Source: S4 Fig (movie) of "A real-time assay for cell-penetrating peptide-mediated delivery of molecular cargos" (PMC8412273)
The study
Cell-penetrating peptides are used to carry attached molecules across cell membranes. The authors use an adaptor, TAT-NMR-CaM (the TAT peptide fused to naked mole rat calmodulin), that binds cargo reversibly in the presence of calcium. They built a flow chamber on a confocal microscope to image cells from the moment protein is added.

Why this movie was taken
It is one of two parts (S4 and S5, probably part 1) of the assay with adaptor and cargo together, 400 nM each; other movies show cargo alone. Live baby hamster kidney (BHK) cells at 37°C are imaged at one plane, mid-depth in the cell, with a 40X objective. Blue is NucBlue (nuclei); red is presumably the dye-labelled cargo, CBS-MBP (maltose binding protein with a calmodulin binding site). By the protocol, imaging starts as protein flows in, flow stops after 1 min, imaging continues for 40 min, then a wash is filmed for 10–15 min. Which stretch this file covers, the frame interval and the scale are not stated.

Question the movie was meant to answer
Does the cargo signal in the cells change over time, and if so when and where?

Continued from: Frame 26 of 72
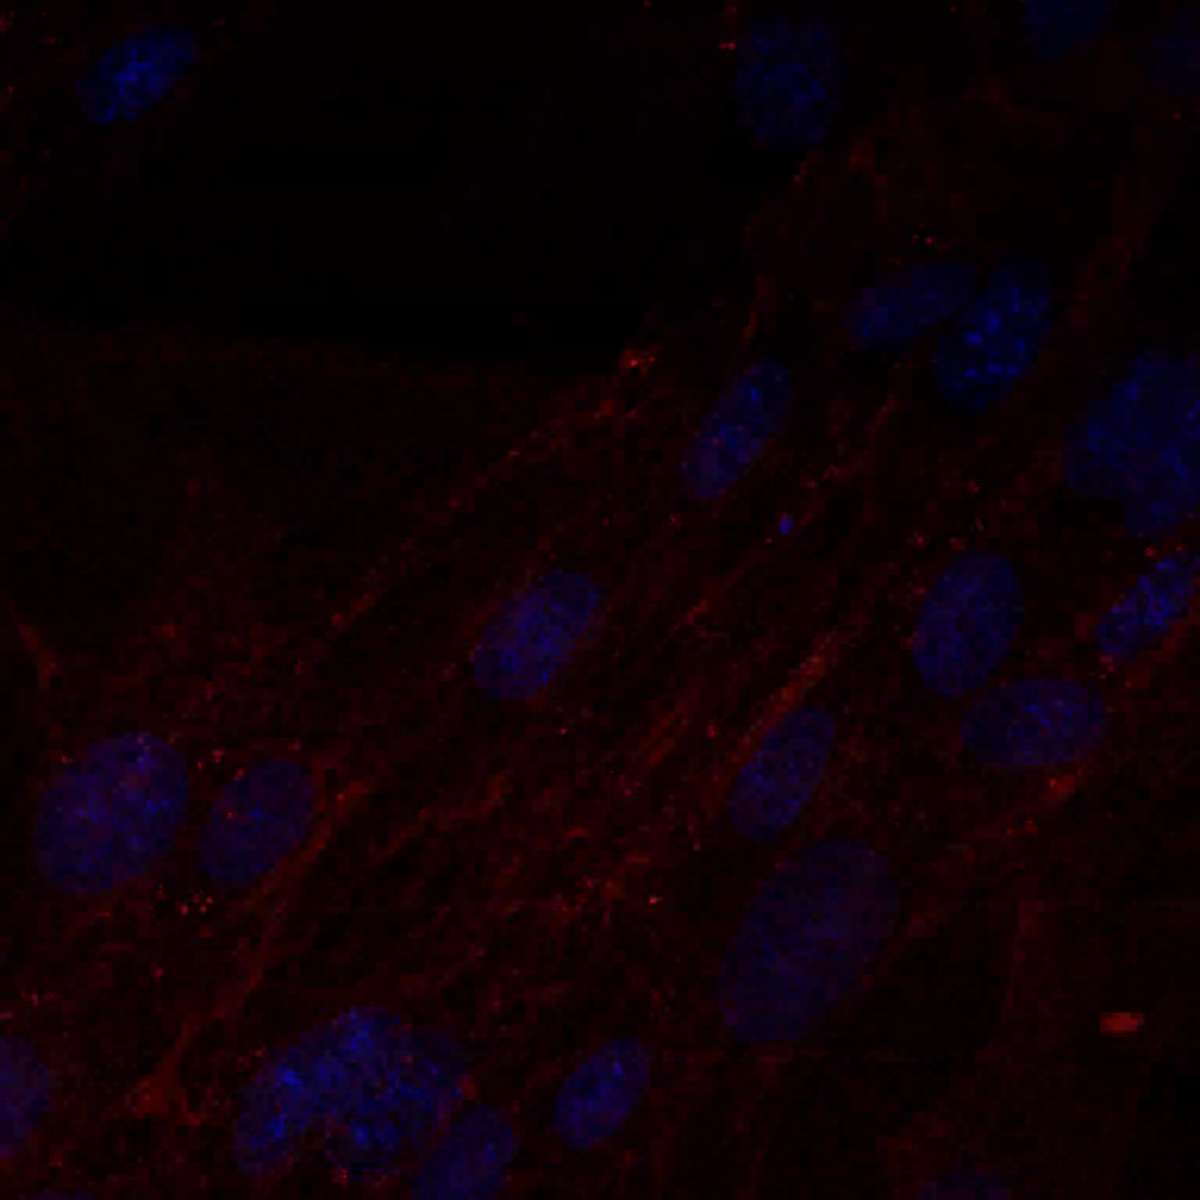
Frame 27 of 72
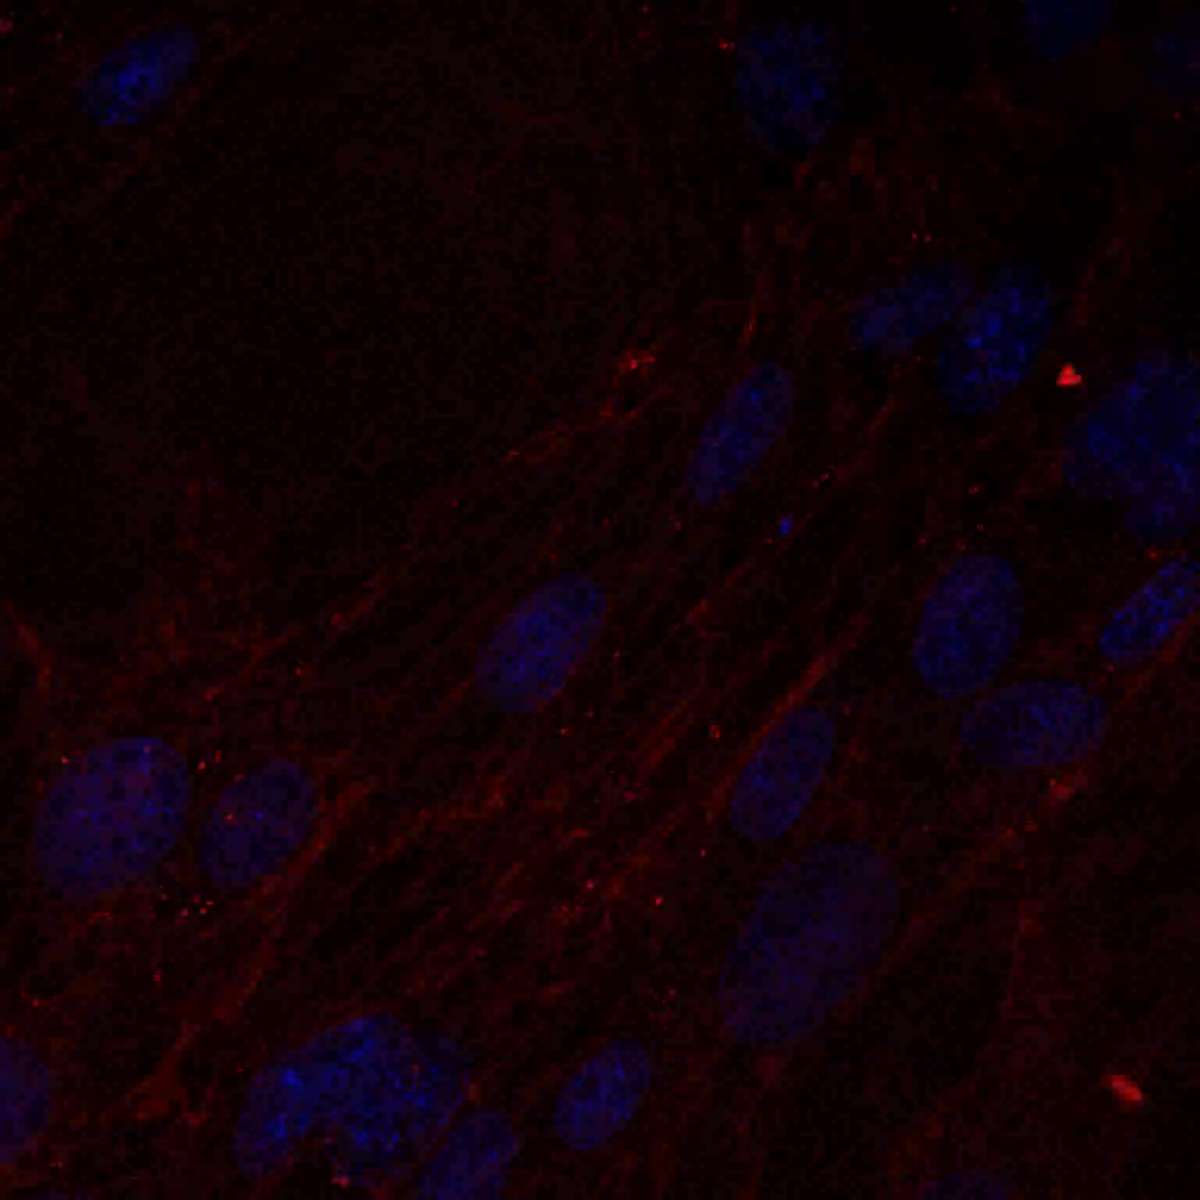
The cells still show no clear gain as the faint veil of light now covers the whole field. It extends across the cell-free space that was dark one frame ago, and the straight margin there has gone. That margin was therefore probably a scan caught midway or compression rather than a fluid front or a cell edge. Faint concentric bands reappear over the cell-free space, as in the earlier haze, which again suggests reflected or stray light rather than dissolved cargo.

Over the cells the haze hardly builds further, and nuclei rise only with their surroundings, so cargo is not visibly collecting inside them. Border streaks and the beaded cell margin look crisper, but they keep their places, so this is more likely clearer rendering than new binding. The puncta around the paired nuclei keep their grouping without multiplying.

A bright clump appears between upper-right nuclei, and another lies at the lower right, near but not at the previous dash's position. Both are probably protein aggregates or debris moving in the medium; whether either sticks to a cell is not yet shown.

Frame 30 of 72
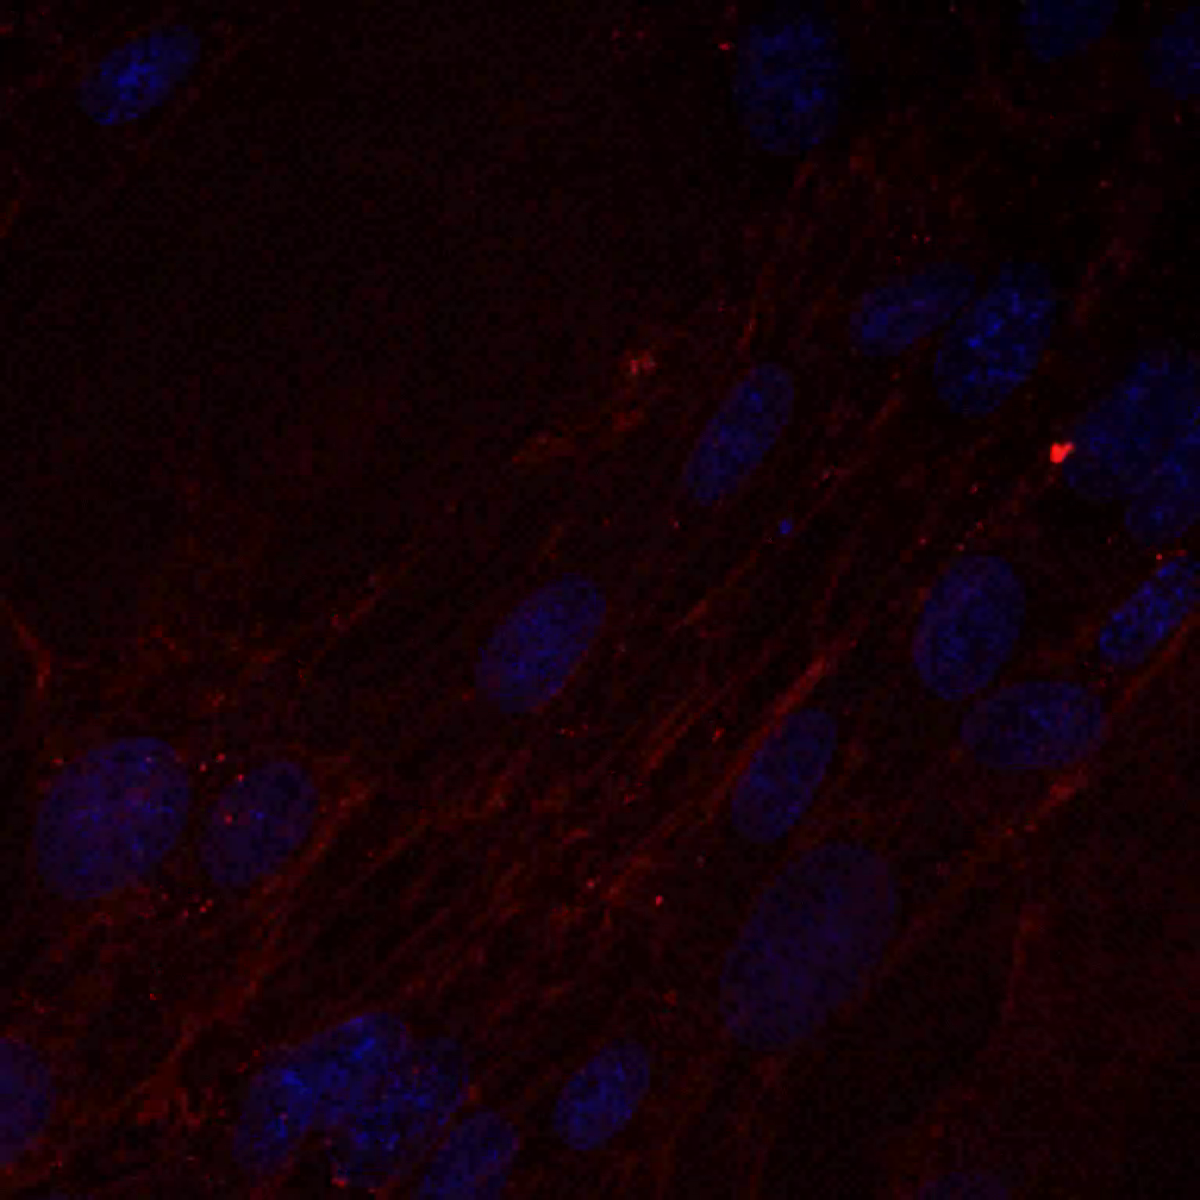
The cells may be slowing one particle of labelled protein at their surface, though nothing shows them taking it in. The bright clump that appeared between the upper-right nuclei travels toward the edge of the large nucleus at the right, covering most of the distance in the first frame and less in the next, then stays almost still. This slowing suggests that it drifted or settled and then met the cells, perhaps held by surface sugars if TAT adaptor is in the aggregate, or merely resting in a crevice between cells. Similar aggregates form in the cargo-alone control, so the adaptor need not be present. It is large for a typical endosome, so an aggregate on the surface is more likely than a vesicle. Unlike it, the lower-right clump is gone within a frame.

The rest of the sheet shows no gain: the haze stays thin, streaks and perinuclear puncta keep their pattern, and the veil over the left-hand nuclei does not build.

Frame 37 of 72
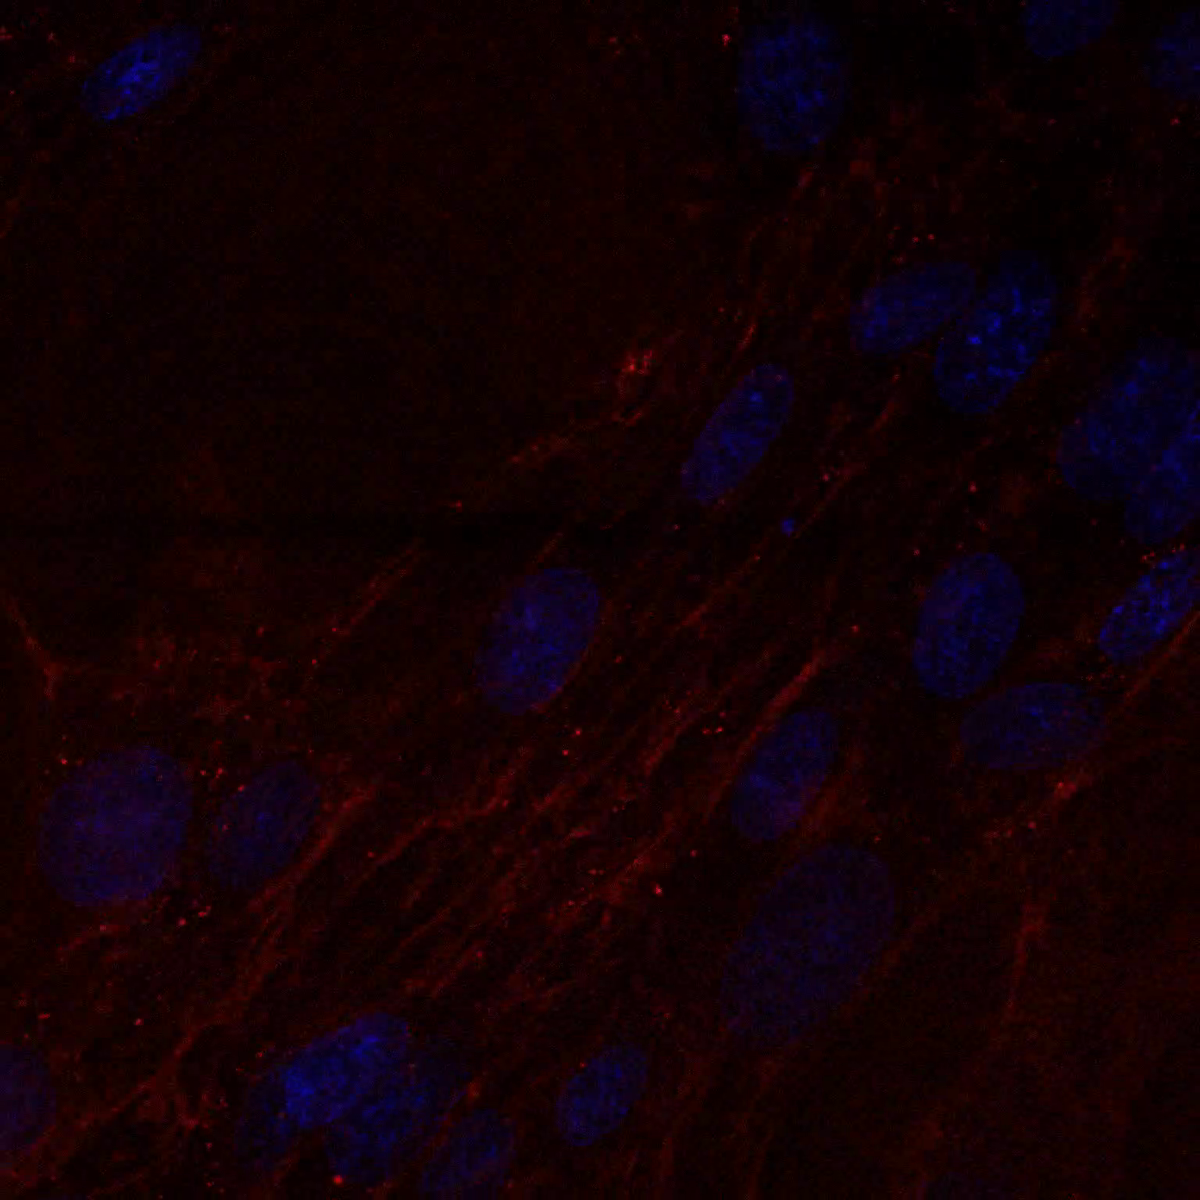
The cells did not keep the labelled particle that had slowed beside them, so any hold at their surface was loose. The clump creeps along beside the large right-hand nucleus through frame 35, slowing and then moving faster, while turning and changing outline. By frame 36 it has left that spot, and a similar clump lies far away beyond the cell margin, gone one frame later. These are probably the same aggregate rolling over the sheet and then being swept off, though a second one cannot be excluded. Vesicle transport would hardly end in such a jump, so fluid motion is likelier.

The cells' own cargo is unchanged: by frame 37 the border streaks and small puncta are about as crisp as before the first haze and keep their arrangement, so nothing suggests either loss or new endosomes. The thin haze continues, interrupted at frame 37 by one dark strip across the field, and the veil over the nuclei does not build, so cytosolic or nuclear cargo delivery remains unshown.

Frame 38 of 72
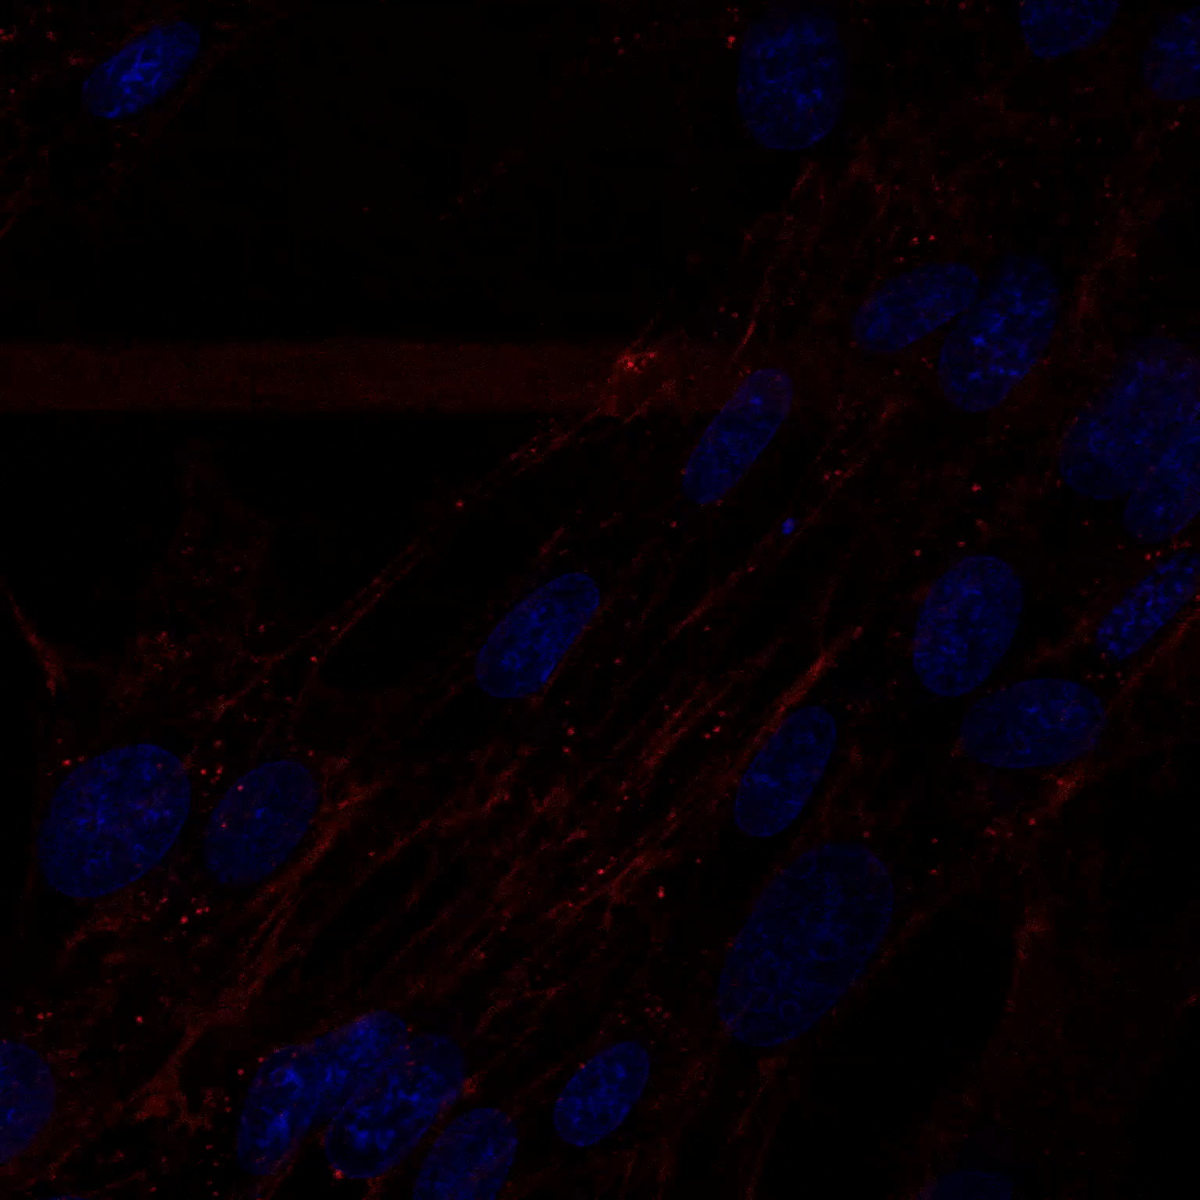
The cells have kept their bound and vesicular cargo while the labelled medium around them has largely been washed away. The added haze collapses within one frame, and outside a remaining band the cell-free space is now only about a third as bright as before the haze began, below anything seen after protein arrived in S5. Streaks and puncta, by contrast, are about as distinct as before the haze. That is the result expected if free cargo is exchanged and cell-associated cargo is not.

A straight-edged band of haze remains across the field, strongest over the cell-free space and fading toward the upper right as the earlier haze did. It fits added light returning for part of a scan, although leftover compression is possible.

NucBlue recovers in the lower nuclei, so a small focus shift accompanies the change. The veil vanishes from the nuclei, which fall to the level of the cleared medium, so no cargo is visibly held inside them. The brightest puncta were already present at frame 37, so sudden endocytosis is unlikely, and no diffuse cytosolic cargo appears.

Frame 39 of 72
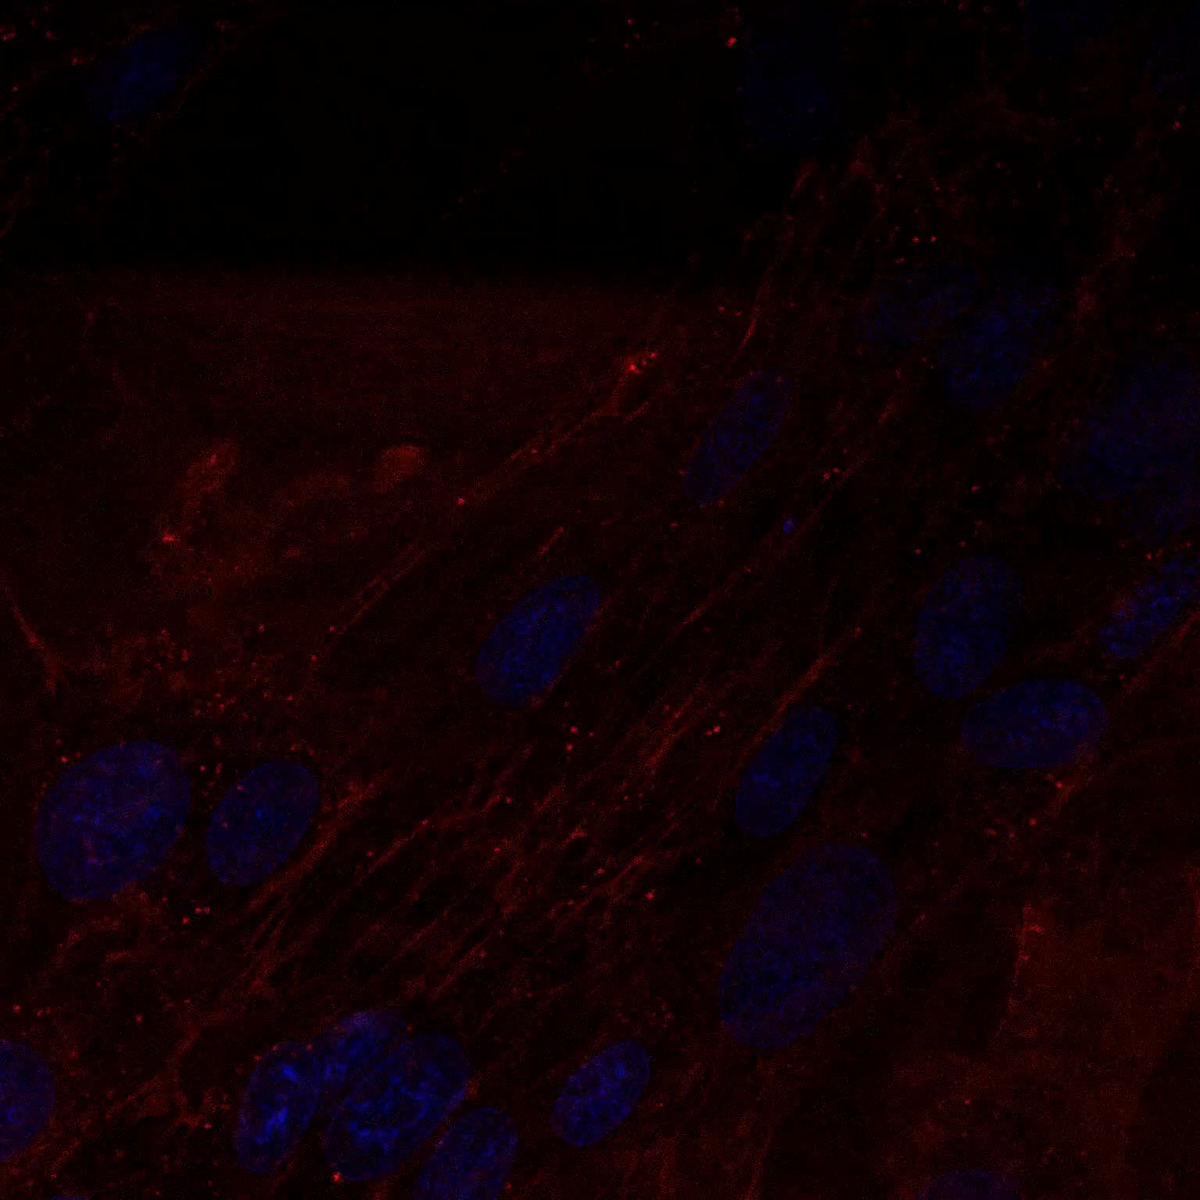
The cells are probably being imaged through a brief disturbance, and their cargo is not changing. Haze returns within one frame, strongest in the cell-free gaps at left and lower right, and begins partway down the field at a nearly straight margin, as if it rose during the scan. Cells look darker than those gaps overall, but nuclei and the cytoplasm beside them rise by similar amounts and the haze weakens toward the upper right as before, so this does not prove that cells are excluding free protein.

NucBlue dims strongly in the upper nuclei, by about three quarters at the top, but little in the lower-left cluster, so the plane has probably moved and then recovered during the scan. Upper streaks and puncta stay sharp there, suggesting they lie at a different height from the nuclei, perhaps near the cells' base.

Ragged patches newly seen in the left gap could be deposits on the glass, settled aggregates or a thin cell process. In other work such adaptor complexes also bind the coverslip [PMC9720253]. Perinuclear puncta do not clearly multiply.

The upper nuclei dim where haze is absent, so focus cannot explain the haze by itself.

